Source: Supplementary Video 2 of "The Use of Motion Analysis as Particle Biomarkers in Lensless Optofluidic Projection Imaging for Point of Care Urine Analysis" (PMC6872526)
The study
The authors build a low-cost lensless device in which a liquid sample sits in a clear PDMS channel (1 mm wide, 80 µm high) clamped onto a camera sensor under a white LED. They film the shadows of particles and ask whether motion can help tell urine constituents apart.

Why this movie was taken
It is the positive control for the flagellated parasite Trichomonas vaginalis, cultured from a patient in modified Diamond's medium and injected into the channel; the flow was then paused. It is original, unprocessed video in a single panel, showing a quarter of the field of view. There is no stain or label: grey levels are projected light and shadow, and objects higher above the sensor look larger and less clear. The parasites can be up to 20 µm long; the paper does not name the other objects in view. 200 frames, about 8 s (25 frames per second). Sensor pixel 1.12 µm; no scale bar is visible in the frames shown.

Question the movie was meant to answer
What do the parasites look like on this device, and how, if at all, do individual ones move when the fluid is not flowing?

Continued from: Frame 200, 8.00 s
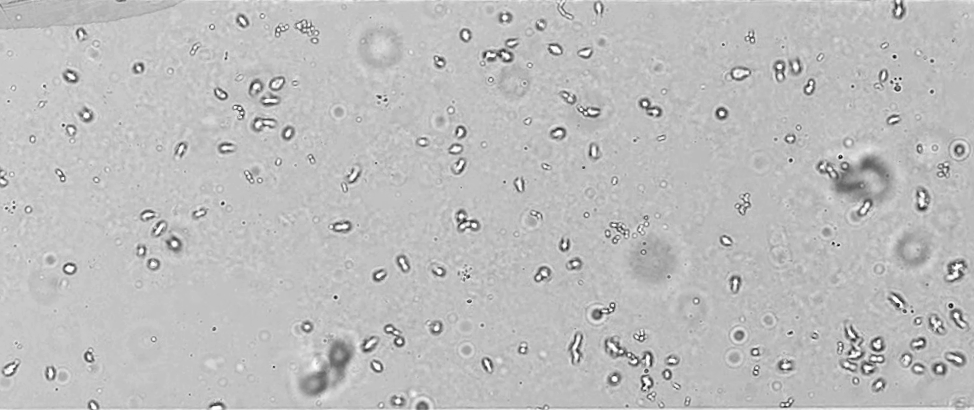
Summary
*Trichomonas vaginalis* swims by beating its flagella (known from other work; unresolved here). At this scale viscosity stops a cell almost as soon as thrust ends, so each turn or shift reports current drive. Some cells were active from the first fractions of a second. One oval near mid-channel rotated clockwise from the start, about two full turns in 3.4 s, then slowed, travelled more and later reversed its turn. A rounded body near the upper edge spun the other way at about one turn per second throughout. The cell above the two-lobed mass cycled through compact, upright and near-horizontal poses while advancing in a nearly straight line, about 65 µm net (8 µm/s if the pixel scale holds): probably corkscrew swimming. A bright-centred cell instead curved back on itself, covering roughly 100 µm but ending only about 35 µm from its start.

About half of the roughly 100 cell-sized bodies visibly changed pose or place over 8 s, and about a third did not. The fluid was nearly but not fully still: loose beads crept together at about 1 µm/s and faint specks, probably higher in the channel, at up to about 5 µm/s. That slow, one-way drift cannot explain opposed turns or travel against and across it.

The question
Largely answered. The likely parasites appear as oval, tapered or round bodies with bright centres and dark rims, and one cell can change between these outlines as it turns, tips or perhaps deforms. With flow paused, active cells pivot, spin, reverse or swim slowly, independently of neighbours, which fits the slow spinning and corkscrew locomotion the authors describe for this parasite. The 0.00 and 0.32 s frames show the first turn; 1.61, 4.42 and 8.00 s show changed orientations and the steady advance of the corkscrewing cell. Rotation sense and cycling need the intervening frames. Flagella and undulating membranes are unresolved. Without a label the movie cannot identify the still bodies: an immotile, round pseudocyst is a known state of this species (PMC13750659), but stuck or dead parasites and other cells are equally possible.

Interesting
1. One cell repeats its poses about every 0.7–0.8 s after about 4 s, and more slowly, about 1.0–1.6 s, before, yet advances at nearly the same speed. Repetition and advance are fairly certain; a tilted body swept round its path is the likely mechanism. The cell by the bead chain also turns compact about every 2 s. High-speed phase contrast at several heights would show whether the flagella or a nearby wall set the rhythm.

2. Cells switch between turning and travelling, and the mid-channel oval reversed its turn more than once, around 5.7 and 7.7 s. Other work describes trichomonads alternating nearly straight swimming with abrupt reorientation (PMC8630684). Here altered flagellar coordination, intermittent wall contact or out-of-plane wobble could all contribute; confidence is moderate for switching, low for cause. Three-dimensional tracking with flagella resolved would separate these.

3. A bead chain moved with an adjacent parasite, clearest at 5.75–6.43 s and opposite to the slow drift. It may be attached or dragged by flagellar flow, possibly helping cells meet microbes. Coupling is likely, attachment uncertain, uptake unseen. Inert tracer beads beside live and immobilised parasites, plus labelled microbes, would distinguish stirring, adhesion and ingestion.

